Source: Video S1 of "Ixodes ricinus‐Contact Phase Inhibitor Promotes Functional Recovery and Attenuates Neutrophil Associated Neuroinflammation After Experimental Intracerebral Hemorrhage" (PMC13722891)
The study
The authors test Ir-CPI, a small protein derived from the saliva of the tick Ixodes ricinus that inhibits coagulation factors XIa and XIIa, in a mouse model of brain haemorrhage made by injecting collagenase into the striatum. They also examine Ir-CPI together with neutrophils, a type of white blood cell.

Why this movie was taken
It is a separate intravital experiment that accompanies a flow cytometry test on human neutrophils. It films a vein in a living mouse. Green is Ir-CPI labelled with A488; blue is a display colour for Ly6G+ neutrophils labelled with anti-Ly6G-PE. Pixels with both signals would look cyan. The grey background is probably a transmitted-light image (not stated). Single panel, 38 frames; the printed clock runs from 0 to about 77 s, so about 2 s per frame if evenly spaced. Scale bar 10 µm. The vein's location, the Ir-CPI dose and whether the vessel was injured are not given in the main text.

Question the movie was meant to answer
Where is the labelled Ir-CPI signal relative to neutrophils in the vein, and does this change over time?

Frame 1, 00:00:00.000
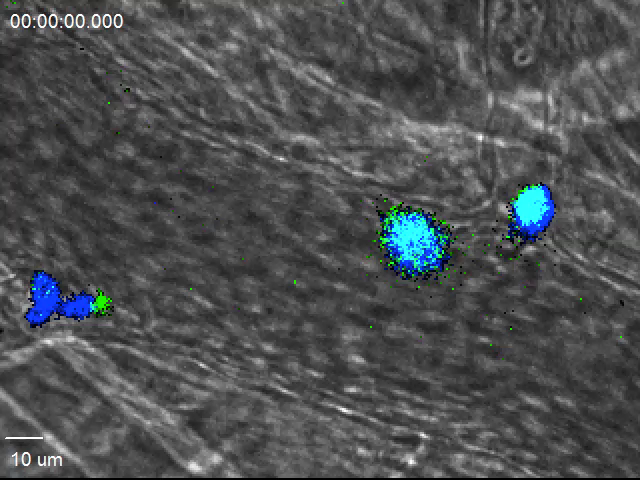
This is a vein in a living mouse, with its lumen running obliquely between two bands of wall and surrounding tissue. The streaky texture inside fits red cells moving in flow. Neutrophils normally travel with the blood, but in venules they can be caught by selectins, roll, and then arrest through integrins. They also contribute to clotting: in other work, activated neutrophils and the DNA traps they release support the factor XII–XI contact pathway, which Ir-CPI blocks. The movie asks whether Ir-CPI stays free in plasma or associates with these cells.

At time zero the association is already present but uneven. Two Ly6G+ neutrophils near one wall carry Ir-CPI signal over much of their bodies. Near the opposite wall, an irregular Ly6G+ group, probably two or more cells, is largely free of it, apart from a compact Ir-CPI patch at one tip that extends beyond the Ly6G signal. The lumen shows only scattered specks, so little free Ir-CPI is detectable at this display threshold.

The neutrophils' position suggests adhesion, but one frame cannot show arrest. Overlap cannot separate surface binding from uptake or stacking in depth, and A488–PE spillover could add to it, although the Ly6G-only and Ir-CPI-only regions argue against spillover explaining everything.

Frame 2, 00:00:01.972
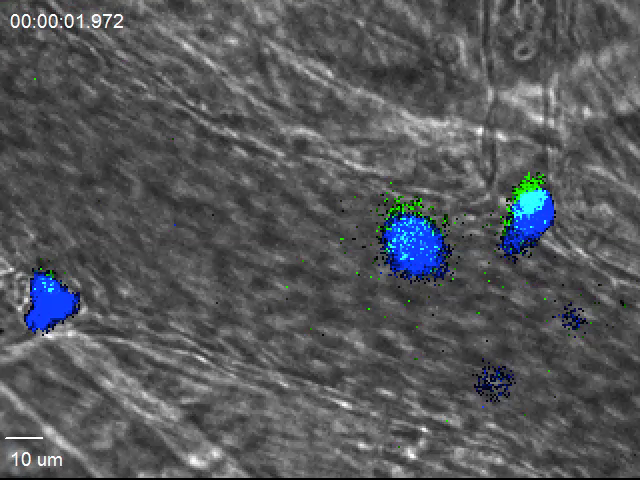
Two neutrophils near one wall and the main body of the Ly6G+ group opposite stay in place for 2 s while blood streams past, which supports adhesion (or very slow rolling) over free transit. The group's side arm and the Ir-CPI patch at its tip are gone. A weakly held cell may have been swept off with its cargo, or may have folded against its neighbour, now more triangular.

The Ir-CPI signal changes faster than the cells. The larger neutrophil keeps only sparse overlap and a diffuse fringe on its wall-facing side, while its neighbour has a compact cap extending past the Ly6G edge. Uptake or degradation would probably be slower, so loosely attached Ir-CPI, cell rotation or a focus change fits better. Because the signal shifts similarly on both cells, motion between channel acquisitions could also contribute.

Two faint Ly6G+ objects without detectable Ir-CPI appear in the lumen, probably neutrophils passing by or out of focus.

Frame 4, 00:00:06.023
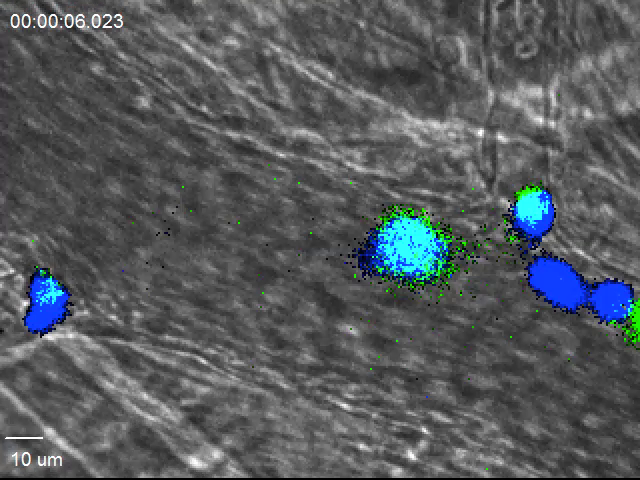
The adhesion site is holding neutrophils while others pass or join it. The two near-wall neutrophils and the cell or cells opposite keep their positions for another 4 s, strengthening the case for arrest. Around 4 s a faint Ly6G band with displaced Ir-CPI signal briefly spans the gap between the near-wall pair, probably a passing neutrophil. Deeper in the lumen, an Ir-CPI patch about the size of a cell appears without detectable Ly6G and is gone by 6 s. It lies about 28 µm downstream of one of the faint Ly6G+ objects seen at 2 s, so it may be that neutrophil with its Ly6G missed, or an Ir-CPI-bearing body that is not a neutrophil.

By 6 s, two new Ly6G+ cells lie in line along the wall beside the smaller one, as would fit rolling or capture, though one appearance cannot separate these. They show almost no overlap, but an Ir-CPI patch lies just beyond the outer one. If channels are captured sequentially, moving cells would separate the two signals, so my earlier use of single-signal regions against spillover, and of Ly6G-only cells as Ir-CPI-free, was too confident.

Ir-CPI again overlaps most of the larger neutrophil and part of the opposite cell or cells. Its return within about 2 s makes net loss at 1.97 s unlikely; rotation, focus or channel timing fits better, although rebinding remains possible.

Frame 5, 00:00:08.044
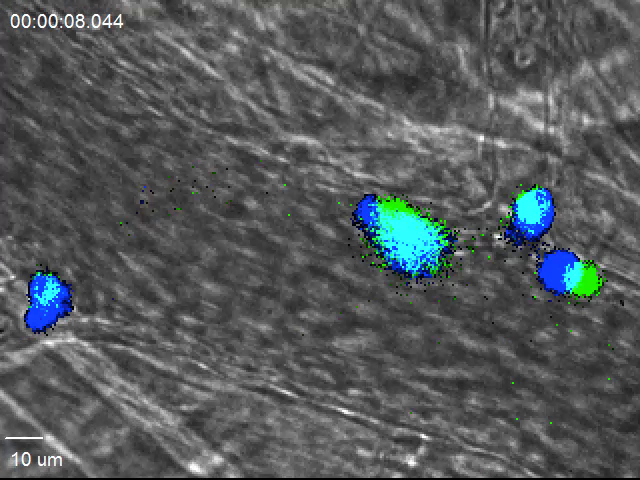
The vein wall keeps its three established neutrophil sites while traffic past them turns over. The smaller near-wall neutrophil and the cell or cells opposite barely move, and both still carry overlapping Ir-CPI, so this association has outlasted several seconds of flow. Of the two newcomers, the outer has left, which argues against stable capture. A rounder Ly6G+ cell sits near the inner one's position, but whether it is the same cell is unclear.

That cell has a similarly sized Ir-CPI disc displaced several micrometres along the wall. The larger neutrophil gains a Ly6G lobe, probably a second cell passing or joining it, with an Ir-CPI patch offset the same way. The matching offsets favour Ir-CPI-bearing neutrophils moving between channel captures. If the near-wall cell is instead the inner newcomer, held in place, its disc could be an adjoining Ir-CPI-positive cell or a polarised patch.

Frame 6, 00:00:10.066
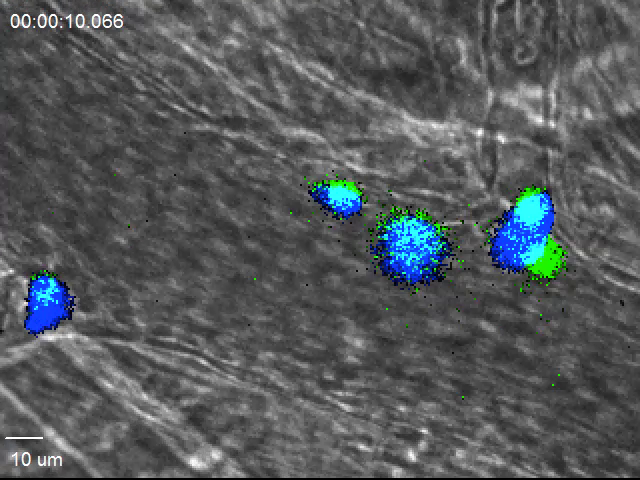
Neutrophils now appear to be rolling along the vein wall past arrested ones. The cell beside the smaller near-wall neutrophil has apparently advanced about 14 µm and now abuts it. The lobe on the larger neutrophil has separated, and a small Ly6G+ cell lies about 8 µm further along the same wall. If these are the same cells, both travel the same way at roughly 4–7 µm/s, plausible for selectin-mediated rolling, though 2 s sampling cannot exclude replacement. The 8 s note's departed outer newcomer may simply have rolled into the inner position.

The Ir-CPI disc advances with its neutrophil while trailing it by several micrometres. This supports a mobile Ir-CPI-bearing cell imaged sequentially and weakens the fixed-neighbour explanation; a trailing patch remains possible. The stationary smaller neutrophil keeps strong overlap with little offset, as expected if motion separates the signals. The larger one's overlap becomes patchier, perhaps because the passing cell had added signal.

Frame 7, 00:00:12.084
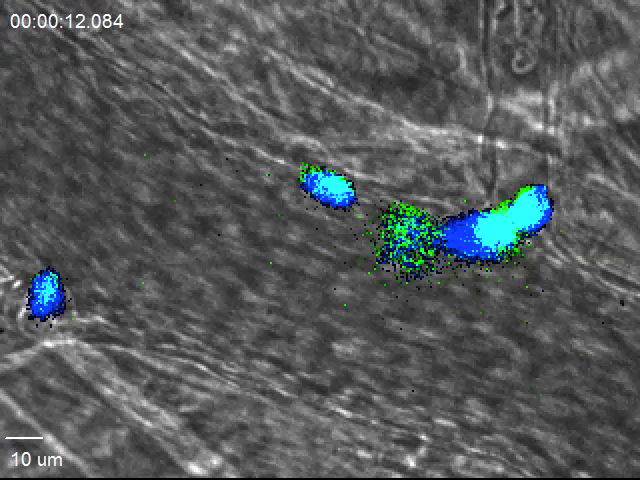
A neutrophil appears to roll off the smaller arrested one and toward the larger, bringing its Ir-CPI along. It advances about 13 µm in 2 s, much the same pace as before, and its Ir-CPI now lies mostly within the rear part of its Ly6G signal, still displaced by roughly 8 µm. A fixed delay between channel captures predicts such a steady offset at a steady speed, and a patch that stays behind on the wall now looks unlikely. Ir-CPI held toward the cell's rear remains possible.

The small neutrophil farther along the wall creeps about 4 µm the same way with strong overlap, while the arrested smaller cell remains richly Ir-CPI-positive. The opposite Ly6G+ group keeps its site, but its footprint shrinks by about a third as its projecting corners disappear. One of its cells may have left, or part of the group may have gone out of focus; the remaining cell still carries Ir-CPI.

The larger neutrophil keeps its site, but both signals thin to speckle. Joint dimming argues against selective Ir-CPI release. Its blurred footprint, nearly 20 µm across, suggests a cell partly out of focus, perhaps lifting or changing depth, so its earlier overlap fluctuations probably say little about binding.

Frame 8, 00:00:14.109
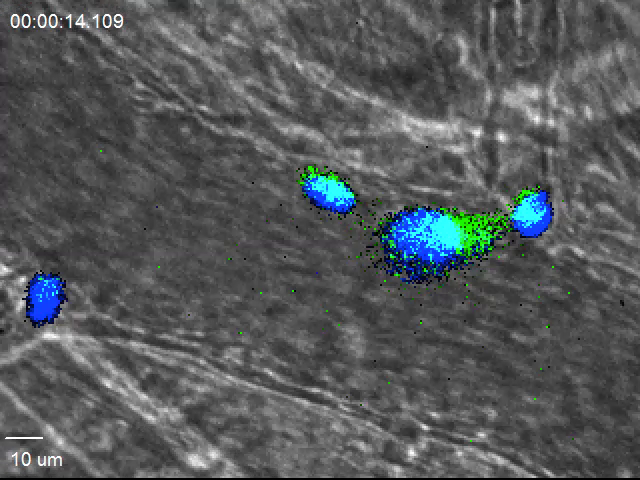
A neutrophil has probably rolled off the smaller arrested cell and onto the larger one's site, covering roughly 10–14 µm in 2 s, a pace similar to the last interval. Its Ir-CPI still trails the Ly6G signal by about 8 µm, reaching back almost to the arrested cell. A steady offset at a steady speed remains what a delay between channel captures predicts. A rear membrane tether, known from other rolling neutrophils, could stretch the same way but should also carry Ly6G. The larger neutrophil may lie beneath the newcomer or may simply have come back into focus; their signals cannot be separated.

The small neutrophil farther along has almost stopped, as if pausing or arresting. It and the smaller arrested cell both keep strong overlap, with a thin Ir-CPI fringe on the same wall-facing side. Neither cell moves much along the wall, but the vein wall itself has shifted by about 1.5 µm, so brief tissue motion between channel captures probably explains this better than polarised binding.

The opposite cell keeps its Ly6G signal while overlapping Ir-CPI thins to scattered specks, so its association looks weaker here, though detection may be near threshold.

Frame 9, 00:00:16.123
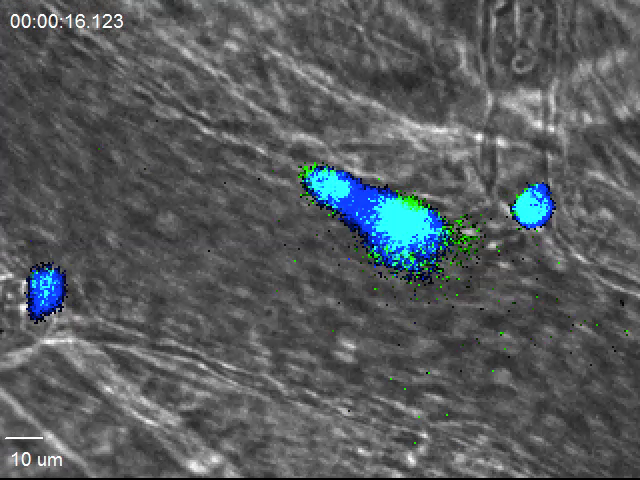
Rolling neutrophils are closing the gap to the small neutrophil farther along the wall, which now appears arrested: it has barely moved relative to the other held cells while its neighbours arrive. Ly6G signal now joins it to the larger neutrophil's site. The Ir-CPI-rich mass there has advanced roughly 10–12 µm the same way, probably the roller from the last interval passing over or beside the larger cell. The bridge itself carries almost no Ir-CPI. It could be the roller's leading side imaged after its Ir-CPI, a third neutrophil, or contact between cells; true fusion is not implied.

Sparse Ir-CPI without Ly6G lies behind the mass. Another cell entering between channel captures or shed material could explain it, and the next positions should help.

The smaller arrested neutrophil now overlaps Ir-CPI across most of its body. The opposite cell regains some overlap, so the weaker association I noted at 14 s was probably detection flicker.

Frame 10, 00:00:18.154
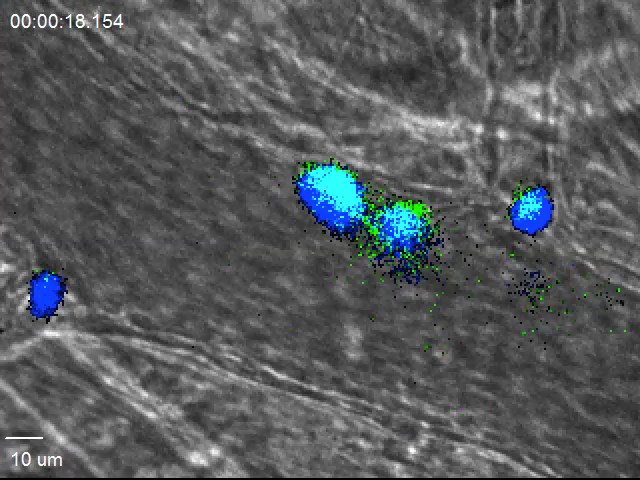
A rolling neutrophil has probably moved off the larger cell and reached the small one farther along the wall. The Ly6G bridge is gone, the small cell's site has swollen to about 20 µm, and Ir-CPI fills its rear and wall-facing part. That the Ir-CPI arrives where the bridge's Ly6G had pointed favours the bridge having been the roller's leading side, imaged after its Ir-CPI. The two cells may be touching or only overlapping in depth; spreading by the small cell alone seems too fast.

The larger neutrophil's site returns to the speckled, mixed signal of 12 s, so a blurred cell probably stayed there while the roller passed. The stray Ir-CPI behind it has largely gone without a distinct cell emerging, leaving its source unresolved.

The smaller arrested neutrophil and the opposite cell hold position, yet both lose Ir-CPI overlap, the latter almost completely. Having risen together at 16 s, they probably reflect shared detection or focus changes rather than release.

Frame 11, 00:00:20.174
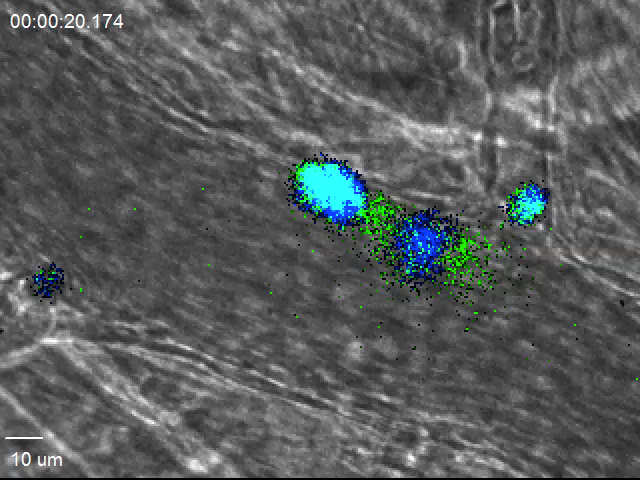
The roller that reached the small neutrophil farther along the wall has probably been held there. The roughly 19 µm Ly6G+ mass barely advances, and Ir-CPI now fills most of it. Ir-CPI catching up with Ly6G is what a slowing cell imaged sequentially would show, but improved detection could contribute.

The larger neutrophil's site seems less settled. Its speckled Ly6G signal lies about 7 µm farther back and toward the lumen, flanked by diffuse Ir-CPI patches. One possibility is that its occupant moved toward the mass while another blurred neutrophil, perhaps the faint one behind it at 18 s, entered. My inference that one blurred cell stayed at this site now looks too firm.

The smaller arrested neutrophil and opposite cell keep their sites, but their Ly6G areas shrink, and the opposite cell dims sharply. With wall contours changing too, a focus shift fits better than detachment. The smaller cell's higher overlap therefore need not mean new Ir-CPI binding.

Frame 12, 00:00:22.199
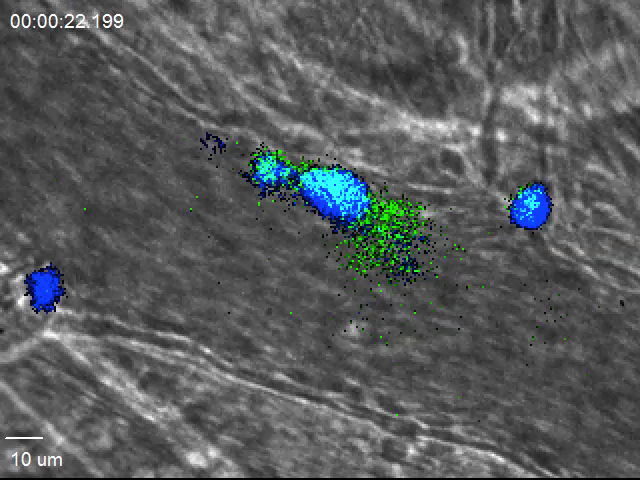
One neutrophil has probably rolled off the front of the mass while another took its place. A small Ly6G+ cell with overlapping Ir-CPI now sits about 18 µm ahead along the wall, yet the mass keeps its site and length. The incomer may be the blurred neutrophil behind, whose compact Ly6G signal has gone, leaving diffuse Ir-CPI close to the mass. My view that the 20 s mass had held its roller may therefore be wrong. Sequential capture could explain Ir-CPI left behind a departing cell, but the sparse Ly6G at its far edge does not fit simply; a defocused cell or shed Ir-CPI remains possible.

The opposite neutrophil's Ly6G returns at the same site, supporting a focus change over detachment, but with almost no Ir-CPI. The smaller arrested cell likewise gains Ly6G area while its overlap shrinks. Constant PE spillover would predict joint rises, so it is a poor explanation here; different channel focus could decouple them without Ir-CPI unbinding.

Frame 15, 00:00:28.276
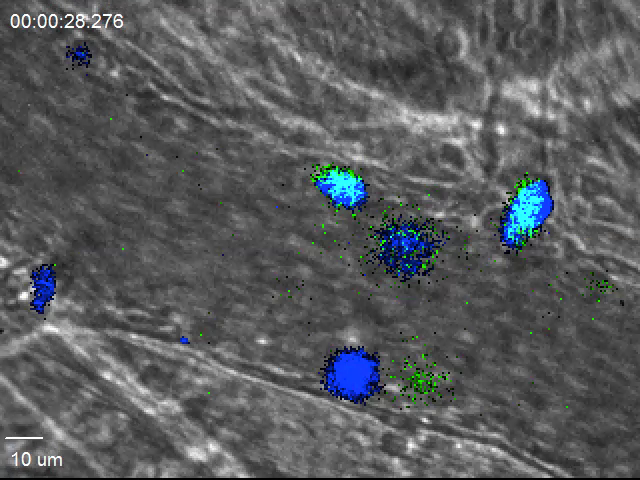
Neutrophils keep streaming along both walls past the held cells, and the fast ones separate most from their Ir-CPI. One apparently rolls about 23 µm toward the smaller arrested neutrophil by 26 s with Ir-CPI trailing by about 11 µm. By 28 s that site is elongated and richly Ir-CPI-positive, as if the roller had caught up and slowed. A round neutrophil now beside the opposite wall has a faint Ir-CPI disc 18–19 µm behind. These offsets fit a channel delay of roughly one second or somewhat less, but spillover captured earlier would trail too.

The held mass has shrunk to one compact, strongly Ir-CPI-positive cell, so its partner probably rolled on with the cell ahead. Behind it, the larger neutrophil's site loses almost all detectable Ly6G at 24–26 s, then shows blurred Ly6G again by 28 s; diffuse Ir-CPI is there at 26 s. Its neutrophil may have gone deep out of focus, or left and been replaced, so continuous holding is not shown. Either fits better than the shed Ir-CPI I considered at 22 s. The opposite arrested neutrophil still shows almost none, so being held does not guarantee detectable Ir-CPI.

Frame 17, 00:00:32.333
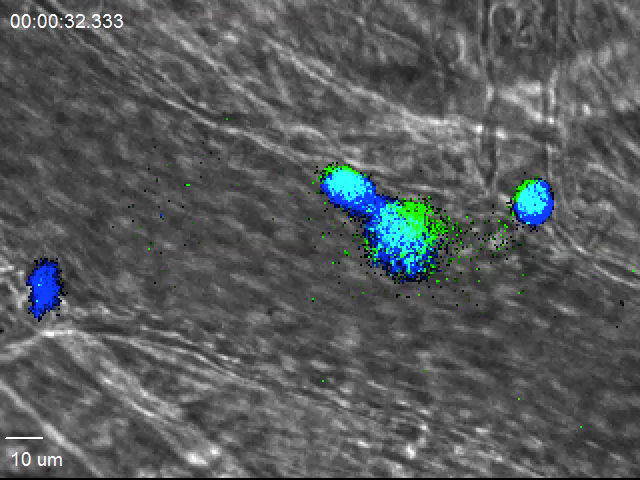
A neutrophil has probably peeled off the smaller arrested one and rolled onto the larger cell's site. By 30 s, the elongated arrested cell was compact again and a new Ly6G+ body lay about 24 µm ahead of it, trailed by Ir-CPI about 12 µm behind. This supports reading the 28 s shape as two touching cells. By 32 s, Ir-CPI fills much of the merged mass, concentrated at its rear and wall-facing side, as if the roller had slowed on meeting another cell. A Ly6G-only bridge again reaches the held neutrophil ahead, as at 16 s, and is probably the roller's leading side.

The blurred neutrophil at this site barely moved between 28 and 30 s, so a held, defocused cell regains plausibility after my doubts at 20 s, although the near-absence of Ly6G here at 24–26 s leaves replacement possible.

The fast neutrophil along the opposite wall has passed. The arrested cell there dimmed and recovered its Ly6G with hardly any Ir-CPI, which again suggests a focus change and argues against uniform spillover.

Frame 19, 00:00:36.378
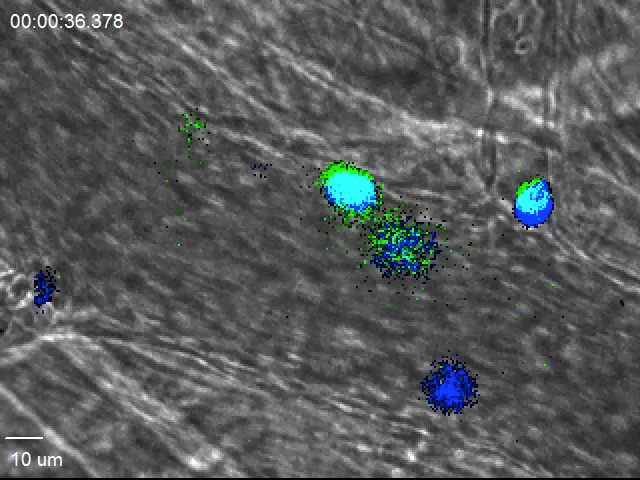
A neutrophil has probably left the larger cell's site without stopping at the held one ahead. At 34 s the mass still carries strong Ly6G, with Ir-CPI about 10 µm behind and wallward. By 36 s only mixed speckle remains and the bridge is gone, while the held cell has barely grown. A faint Ir-CPI patch now lies well downstream, but nothing ties it to that roller; defocus could also contribute to the dimming.

The two arrested neutrophils on this wall keep their sites, yet at 34 s Ir-CPI shifts wallward on both, then largely realigns by 36 s. The vein wall itself moves by about 1.6 µm over the same interval, so brief tissue motion between channel captures fits, and Ir-CPI redistribution is unlikely.

A round Ly6G+ neutrophil appears near the opposite wall with hardly any Ir-CPI on it or trailing it. It may carry little, or its signal may be missed by focus or timing; arrest cannot be judged yet.

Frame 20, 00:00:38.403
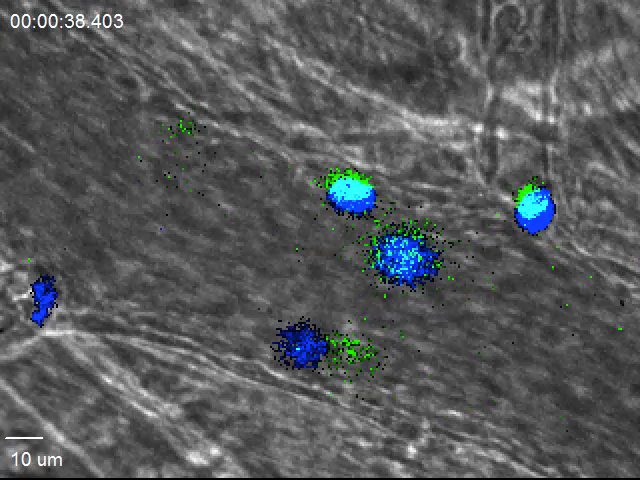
The round neutrophil seen near the opposite wall at 36 s was probably rolling rather than arrested. If it is the same cell, it has travelled about 40 µm downstream, near 20 µm/s, although replacement by another cell is possible. Ir-CPI now trails it by roughly 13 µm, consistent with a channel delay of about two-thirds of a second. The apparent lack of Ir-CPI at 36 s was therefore probably a detection miss.

At the larger neutrophil's site, Ly6G strengthens with no visible bridge and no rear-displaced Ir-CPI. A held cell returning to focus fits better than a new arrival, which weakens my 36 s reading that a neutrophil had left there.

The held cells' Ly6G shifts the same way, by about 1–3 µm, while Ir-CPI lags wallward on both compact ones; this again favours tissue motion over Ir-CPI redistribution. The arrested opposite cell brightens but still shows almost no Ir-CPI. The faint downstream Ir-CPI patch barely moves, so it is unlikely to be the fast roller.

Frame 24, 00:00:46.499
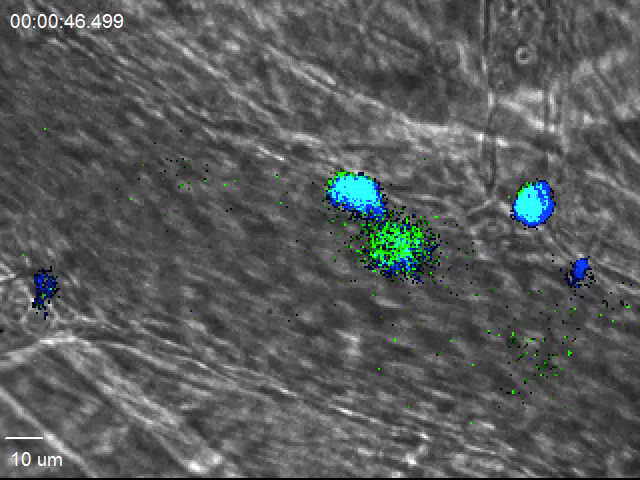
The two compact neutrophils and the blurred larger one on this wall remain held for another 8 s, although the downstream compact one is not quite still: it has crept about 3–4 µm upstream since 28 s while the smaller arrested one stayed put. At the larger cell's site, overlap rises at 42 s, Ly6G dominates at 44 s, and by 46 s Ly6G has thinned while Ir-CPI is strong. With so little displacement, focus changes between channel captures fit better than Ir-CPI binding and release, and constant PE spillover alone would not invert the balance. On both compact cells the wallward Ir-CPI offset comes and goes together, again favouring shared tissue motion.

The downstream compact cell now shows a short tail on its upstream side, toward the larger one. If the cell is crawling upstream, this is probably its leading extension; a tether or simple contact is also possible.

The fast roller near the opposite wall loses detectable Ly6G by 40 s. A faint Ir-CPI patch lies about 25 µm downstream of its earlier Ir-CPI, so it may have rolled on out of focus. By 46 s, a small Ly6G+ cell appears about 20 µm upstream of the smaller arrested neutrophil, with only scattered Ir-CPI behind. A diffuse Ir-CPI patch deeper in the lumen may be another defocused cell. The arrested opposite cell still shows almost no Ir-CPI.

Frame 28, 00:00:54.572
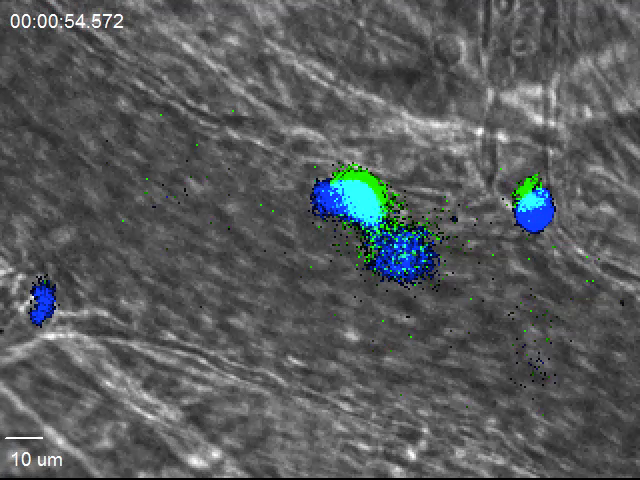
A single neutrophil has probably rolled past all three held cells on this wall, bringing its Ir-CPI along. The small Ly6G+ cell reaches the arrested smaller neutrophil by 48 s and clears it by 50 s, with Ir-CPI trailing about 5–6 µm. At 52 s the larger cell's site swells with strong overlap, then returns to speckle as a Ly6G lobe emerges ahead of the downstream compact cell, with Ir-CPI mostly behind and wallward. If this is one cell, it averaged about 7 µm/s past the first held cell, then roughly 10–12 µm/s past the other two. Brief adhesion, or simple obstruction, could explain the slower first passage, but the signals merge at 48 s, so slowing at the contact itself is not shown. Its scant Ir-CPI at 46 s was probably under-detected.

The compact cell's tail predates the roller and persists, favouring an extension or contact over a passing cell. The diffuse lumen patch flickers in place and shows sparse Ly6G by 54 s, supporting a slow, defocused neutrophil. The opposite arrested cell still lacks detectable Ir-CPI.

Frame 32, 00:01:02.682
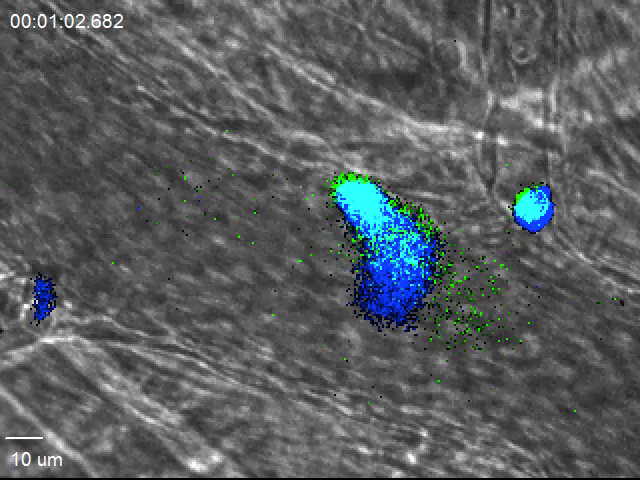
A neutrophil has probably broken free of the downstream compact cell and sped away, while the larger cell's site gathers others. By 56 s a Ly6G+ cell lies about 45 µm ahead, near 22 µm/s if it was the lobe seen at 54 s. Its Ir-CPI trails by about 16 µm, again fitting a delay just under a second. It is undetectable as a cell by 58 s.

At 60 s, a rounder Ly6G body appears at the larger site with Ir-CPI about 11 µm upstream, as expected of a newcomer. By 62 s the site bulges into the lumen, and Ir-CPI overlaps the part nearer the compact cell, as if that newcomer had slowed. The flickering lumen patch has gone, and diffuse Ir-CPI lies between its former place and the bulge. The defocused neutrophil I called slow may have let go and swept in, although another blurred cell could look the same.

Both compact cells stay held with Ir-CPI. The opposite one still shows almost none.

